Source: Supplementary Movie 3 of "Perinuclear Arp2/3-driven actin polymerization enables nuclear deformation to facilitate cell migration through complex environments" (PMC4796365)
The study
The authors film mouse bone-marrow-derived dendritic cells moving spontaneously in microfabricated channels that contain constrictions of set sizes, and test which parts of the cytoskeleton matter when the cell and its nucleus meet a narrow gap.

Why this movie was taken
It is a high-resolution view (60X, binning 2) of a single immature dendritic cell from a LifeAct-GFP transgenic mouse, with no drug treatment mentioned. Green is LifeAct-GFP, which marks actin filaments; red is Hoechst, which marks DNA and so the nucleus. The file opens with a title card. After it, the upper strip is the transmitted-light view showing the channel walls and the constriction, and the lower strip is the green and red fluorescence of the same field. The constriction is 15 µm long, 2 µm wide and 3.5 µm high; the channels are about 7 µm wide. Scale bar 15 µm. The printed clock is in min:sec and reads 16:20 at the end; the caption says hour:minutes, and the printed label is followed here. The frame interval is not stated.

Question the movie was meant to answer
How are actin filaments distributed in the cell, relative to the nucleus and the constriction, and does this change over time?

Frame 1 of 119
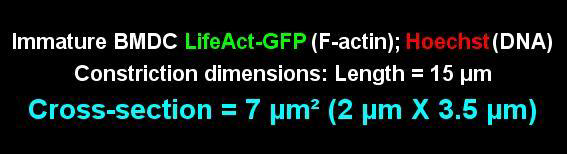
An immature dendritic cell patrols tissue by squeezing through gaps, and here a bone-marrow-derived one will meet a gap far narrower than its nucleus. In such cells, actin polymerization, often driven by Arp2/3 or formins, pushes the front and supports the cortex, while myosin II contracts the rear and cortex. The cytoplasm deforms easily; the nucleus, stiffened by chromatin and the lamina, is usually the part that limits passage. Immature dendritic cells are known to migrate in channels with little need for strong adhesion, alternating fast and slow phases as they sample antigen.

The title card sets the mechanical test: a passage 15 µm long with a 7 µm² cross-section (2 × 3.5 µm), so a nucleus several micrometres across should have to elongate to enter. LifeAct-GFP will report where filaments gather, and Hoechst where the DNA sits and how it deforms. Actin could concentrate at the leading edge, at the rear, or around the nucleus, and each would suggest a different source of force: pulling, pushing from behind, or local squeezing. LifeAct shows filament abundance, not force itself.

No cell is visible yet, so its position, polarity and actin distribution before the constriction remain unknown.

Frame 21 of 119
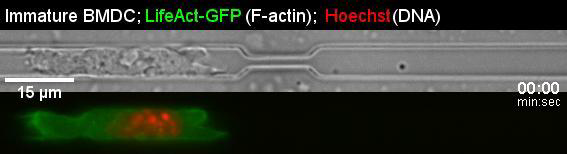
The dendritic cell, before it meets the gap, fills the wide channel as a plug about 44 µm long. Two thin LifeAct-positive protrusions extend along opposite walls toward the constriction, the longer almost at the funnel, suggesting that this end is the front, though with the clock at 00:00 movement is not yet shown. LifeAct outlines the cortex and is somewhat brighter at the far end and in the protrusions, as expected if branched actin is extending the front and a contractile cortex is gathering the rear; myosin is not labelled, so that remains a guess.

The nucleus lies in the front half, about 15 µm long and nearly as wide as the channel, so it is already elongated by confinement yet far wider than the 2 µm gap. Its bright Hoechst spots are probably chromocentres, the clustered pericentromeric heterochromatin typical of mouse cells. No distinct actin accumulation surrounds it, giving a baseline for any later local build-up.

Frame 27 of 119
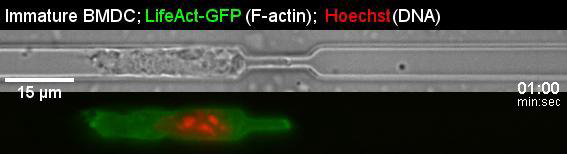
The dendritic cell is migrating and has sent its leading edge into the gap ahead of its nucleus, which confirms the suspected front. Its two wall-hugging protrusions first broaden into a curved, LifeAct-lined front that fills the channel and meets the funnel by 00:30. A finger then shoots several micrometres into the constriction within about 10 s, slows, and by 01:00 reaches roughly 10 µm in, with LifeAct along its sides and brightest at its tip. Actin polymerization there probably helps advance it, though cytoplasmic flow driven by rear contraction could contribute.

The rear also advances about 14 µm in the minute, keeping small LifeAct-rich patches. The nucleus moves about 10 µm, slowing as it nears the funnel, while the rear closes in behind it. It has not clearly entered the funnel or deformed further, and no LifeAct build-up surrounds it. So far, the pliable cytoplasm enters easily, and the nucleus has not yet been tested.

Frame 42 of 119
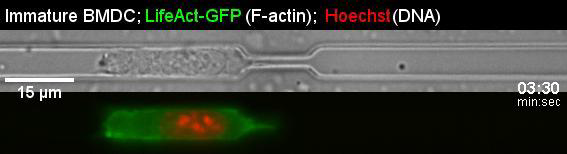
The dendritic cell has switched from advancing to pausing, and its first probe of the gap has failed. The finger holds its reach of about 10 µm until about 01:50. Its LifeAct tip dims at 01:20 but recovers before the finger withdraws, mostly between 02:10 and 02:50, leaving only a blunt stub at the entrance. Retraction thus occurs with filaments still at the tip, so cortical tension overtaking polymerization fits better than simple loss of tip actin. By 03:30 a thinner spike has regrown several micrometres.

The rear keeps closing in until about 02:20, slips back about 3 µm by 03:00, then starts forward again, keeping a LifeAct-rich patch. The shortened cell shows clearer LifeAct along its side cortex for a time, perhaps because the cortex is gathering or thickening.

The nucleus creeps forward, then slips back about 2 µm together with finger and rear, and ends just short of the funnel without further elongation. It is therefore not visibly wedged: this may be a spontaneous slow phase, or resistance felt through the cytoplasm. In immature dendritic cells, slow phases in channels accompany myosin IIA enrichment at the front (PMC4491822), but myosin is not labelled here. There is still no sustained LifeAct build-up around the nucleus.

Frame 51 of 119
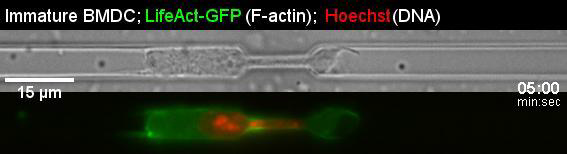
The dendritic cell's second probe succeeds, and the nucleus now follows it into the gap. The regrown spike thickens to fill the passage by 04:00 and emerges by 04:20, where it spreads into a broad front with curved, LifeAct-lined edges. The rear advances about 9 µm, keeping its LifeAct-rich corner, so both frontal extension and rear contraction could be driving passage.

The nucleus reaches the entrance around 04:00 and tapers into it by 04:20. Its narrow tongue then lengthens to about 12 µm inside by 05:00, while most bright chromocentres stay in the wide part behind. The nucleus is thus stretching, with chromatin flowing or being drawn forward before its bulk enters.

By 05:00 LifeAct brightens along both sides of the nuclear neck, strongest near the entrance: the first distinct build-up beside the nucleus. Arp2/3-nucleated actin squeezing the nucleus or softening its lamina is plausible, but cortex crowded into the gap could contribute. It appears after nuclear entry begins, so it may be a response to deformation.

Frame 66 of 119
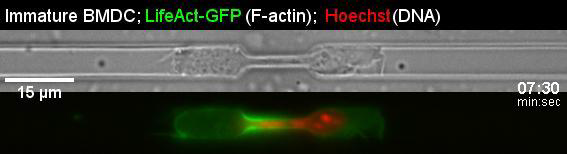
The dendritic cell is moving its nucleus through the gap by redistributing it from a shrinking rear lobe to a growing front lobe. The nuclear tip reaches the exit by 05:20 and bulges beyond it by 05:50, making a dumbbell more than 20 µm long. Chromocentres pass through too; by 07:30 the rear lobe is gone and the brightest lie beyond the exit, although the nuclear tail still occupies the gap.

LifeAct stays concentrated along both sides of the neck and sharpens into a fork at the entrance, to about three times the level seen there when only cytoplasm filled the gap. It is weaker toward the exit and around the emerged lobe, so cortex crowded by the narrow walls alone explains it poorly. Locally nucleated actin, probably Arp2/3-dependent, could be squeezing the nucleus there, but LifeAct cannot show force.

The cell front advances until 06:00, retracts about 6 µm by 06:50, then regains most of it by 07:10. The nucleus keeps moving throughout, but its pace follows the front: about 7 µm/min before the retraction, 2 during it and 4–5 after. Passage therefore does not stop when the front retreats, yet it is fastest while the front extends. The rear advances 6–9 µm overall as its corner patch fades, and it slows at the same time. Frontal traction, or a change in contraction across the whole cell, could set the pace.

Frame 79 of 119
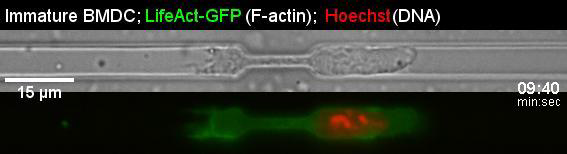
The dendritic cell frees its nucleus, and the actin lining then disappears behind it. The nucleus moves little from 07:50 to 08:30; its tail then jumps about 4.5 µm in 10 s, leaving only a tapered remnant near the exit at 08:40, and by 09:20 the whole nucleus is out. The abrupt release suggests that resistance falls once little of the nucleus remains in the gap. It regains a rounded-ended shape about 15 µm long, much as before entry, so most of the deformation was reversible.

The LifeAct-rich lining outlasts the nucleus locally. At 08:40–08:50 it still covers almost all the passage the tail has just left; it then clears from the entrance toward the exit and fades to diffuse signal by 09:30–09:40. Granular cytoplasm still fills the gap, so narrow walls alone do not maintain this actin, but neither does it need the nucleus beside it at every moment. Slow disassembly behind the tail would explain this; actin pushing on the nucleus from behind is also possible, and some may be carried along.

The front retracts slightly until about 08:20, extends as the tail jumps, and finishes about 7 µm ahead. The rear also speeds up, with LifeAct-rich trailing edges along the walls. Both fit release of a nuclear plug, but renewed protrusion or contraction could equally have caused the release.

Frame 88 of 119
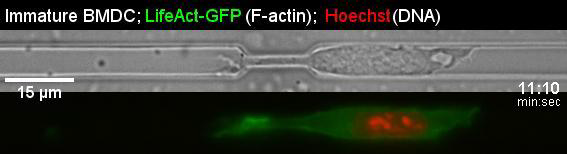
The dendritic cell, its nucleus now free, resumes migration by extending its front and emptying its rear through the gap. The rounded, LifeAct-poor front seen at 09:40 gives way by 10:00–10:20 to thin, curved LifeAct-lined sheets, then to a pointed protrusion along one wall, for a gain of about 13 µm. Branched actin probably drives this ruffling. A clear pocket between the folds by 11:00 could be a forming macropinosome, which immature dendritic cells make readily, or simply trapped medium.

The nucleus moves forward about 8 µm, keeping its chromocentre arrangement. It lengthens by about 2 µm during the fastest advance, around 10:20–10:40, and then partly relaxes, so it still deforms mildly in the wide channel. No LifeAct rim re-forms around it, so this mild stretch is not accompanied by the lining seen in the gap.

The rear lobe drains into the entrance, and LifeAct condenses into a bright patch there by 11:00–11:10 while the gap loses granular cytoplasm. With no nucleus present, this is a different accumulation, probably contracting rear cortex, although crowding of collapsing cortex would also brighten it.

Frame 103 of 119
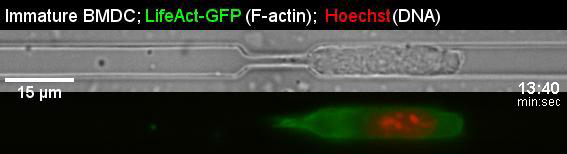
The dendritic cell finishes hauling its rear into the gap, then switches from advancing to gathering itself into a shorter body. Its rear moves about 12 µm, fastest before 12:20, leaving a short tail in the exit half. The LifeAct patch travels with it, stretching into two streaks along the walls at 11:40–12:20, then shrinking and dimming. This fits a contracting rear cortex, probably driven by myosin II, and shows that wall-side actin in the gap is not unique to nuclear passage.

At the front, the clear pocket rounds into a vacuole about 3 µm wide just ahead of the nucleus at 11:20–11:30, then collapses to a speck by 11:40 and is gone by 11:50. Its rounding supports a macropinosome, and immature dendritic cells are known to empty part of such vesicles to the outside in front of the nucleus (PMC4491822); with no fluid tracer, medium trapped between folds remains possible.

The front gains only about 3 µm by 12:00; its thin sheet then folds and withdraws roughly 7 µm, leaving a blunt cap by 13:40. The nucleus advances about 4 µm, then slips back 2–3 µm and shortens slightly. As the cell shortens, LifeAct brightens along the side cortex behind the nucleus, as in the first pause. Protrusion has probably fallen below cortical retraction; the nucleus is already free, so this slow phase needs no nuclear obstruction.

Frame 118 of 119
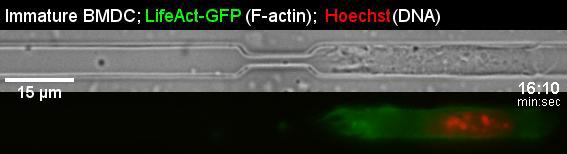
The dendritic cell ends its pause and pulls completely clear of the gap. It holds nearly still until 14:30, with only a LifeAct-edged front and a small wall-side spike, so protrusive activity persists without net advance. A thin, LifeAct-poor front then spreads: it gains 2–3 µm by 14:50 while the nucleus barely moves, and about 5 µm by 15:00 against about 2 µm for the nucleus. The nucleus and rear then speed up together, fastest from 15:00 to 15:30. The nucleus advances about 17 µm in all and the tail slips out of the exit by 16:10.

Front extension therefore precedes this restart, but rear contraction or tail detachment probably helps, as LifeAct gathers in a ragged, streaked rear. Those streaks could be contracting cortex or folded membrane left by the collapsing tail. In immature dendritic cells, fast phases are known to go with myosin IIA at the rear (PMC4491822).

The nucleus lengthens by about 2 µm and narrows slightly as the cell accelerates, keeping its chromocentre arrangement, and gains no LifeAct rim in the open channel. Rear-biased actin thus accompanies fast migration and a mild nuclear stretch here, whereas the sharp lining along the nuclear neck appeared only with its passage through the gap, consistent with a local, transient response to strong deformation.

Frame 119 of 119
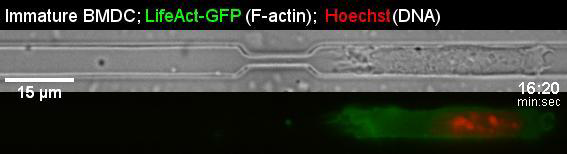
The dendritic cell is still migrating as a unit as the record ends. In 10 s its chromocentres shift forward about 1.5 µm with their arrangement unchanged, and the rear keeps pace within about a micrometre, so the nucleus is carried along, still slightly elongated, without visible new deformation. LifeAct stays richest in the ragged rear, consistent with a contracting cortex, and forms no distinct rim around the nucleus.

The front advances about 2 µm and changes shape: its thin sheet becomes sharply folded, and LifeAct outlines a ring about 2 µm across. This could be a ruffle closing into a macropinosome, but one frame cannot show uptake. The cell has left the gap empty, apart from a small particle drifting in from the channel behind, which is not part of its tail.

Over the movie, actin filaments shift between front, rear and nuclear neck, with the sharpest perinuclear build-up during the squeeze. Whether that actin drives passage requires perturbing it.

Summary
A migrating dendritic cell extends an actin-rich front and gathers its rear, while its stiffer nucleus limits passage through narrow gaps. This cell sends a LifeAct-tipped finger into the constriction by 01:00, withdraws it by about 02:50 and pauses with its nucleus just short of the funnel. A second probe, visible by 03:30, crosses by 04:20 as the nucleus begins to enter. The nucleus stretches into a dumbbell by 05:50, slows while the front retracts, releases its tail abruptly at 08:40 and is fully out by 09:20, regaining a rounded-ended shape. LifeAct lines the nuclear neck from about 05:00, sharpens at the entrance by 07:30, briefly outlasts the departing nuclear tail and fades by 09:40. Local actin, probably nucleated by Arp2/3, may squeeze or soften the nucleus, but frontal traction or rear contraction could also drive its transfer. The rear then enters the gap with its own LifeAct patch, a macropinosome-like vacuole forms and collapses at the front around 11:20–11:50, the cell pauses around 13:40–14:30, and it leaves the gap by 16:10. It is still migrating at 16:20, with LifeAct richest at its rear.

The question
The movie answers this clearly for one cell's actin distribution, and partly for its relation to the nucleus. Before entry, LifeAct marks the cortex, rear and frontal protrusions, without a distinct perinuclear build-up (frames 21–42). During nuclear passage, it concentrates along both sides of the nuclear neck, strongest near the entrance, at about three times the cytoplasm-only level (frames 51–66). It stays for some tens of seconds in the passage the tail has left, then clears toward the exit and fades (frames 72–79). Later it gathers in the rear, including inside the gap without a nucleus, though less brightly (frames 88–103), and in the ragged rear of the freed cell (frames 118–119). Wall-side actin is therefore not unique to nuclear passage. Untreated control cells in a companion movie of the study show the same lining, so it is not peculiar to this cell. In that movie a cell treated with the Arp2/3 inhibitor CK666 shows little neck LifeAct and fails to pass, but another treated cell does show some; this movie alone leaves the causal role untested.

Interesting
First, the nucleus's pace follows the front. It moves about 7 µm/min while the front extends, 2 while the front retracts from 06:00 to 06:50, and 4–5 when it re-extends. Front and nuclear speed correlate over the whole movie (about 0.8), more strongly than rear and nuclear speed. Frontal traction could set the pace, or one change in contraction could move all parts together. I am confident of the timing but unsure of the force. In a companion movie, myosin IIA is bright at the rear and dim beside the nucleus in the gap, which argues against myosin squeezing at the neck but not against rear pressure. Acute local inhibition of protrusion at the front, myosin II at the rear, or Arp2/3 near the neck could separate these options.

Second, the neck actin is biased toward the entrance and lingers behind the nuclear tail. This could reflect nucleation where the nucleus tapers most, followed by slow disassembly, or cortex piling up as the rear lobe drains. I am confident of the bias and lag, and moderately doubtful of their origin. Imaging Arp2/3 and a membrane marker, with photobleaching of LifeAct, would help separate new assembly from crowding.

Third, the nucleus regains its shape after severe stretching, and later lengthens by about 2 µm whenever the cell migrates fast in the wide channel. This suggests a largely elastic nucleus that still deforms easily, though lasting lamina or DNA damage could go unseen. I am confident of the shape changes only. Lamin A/C, nuclear-leakage and DNA-damage reporters, followed through repeated passages, would test this.

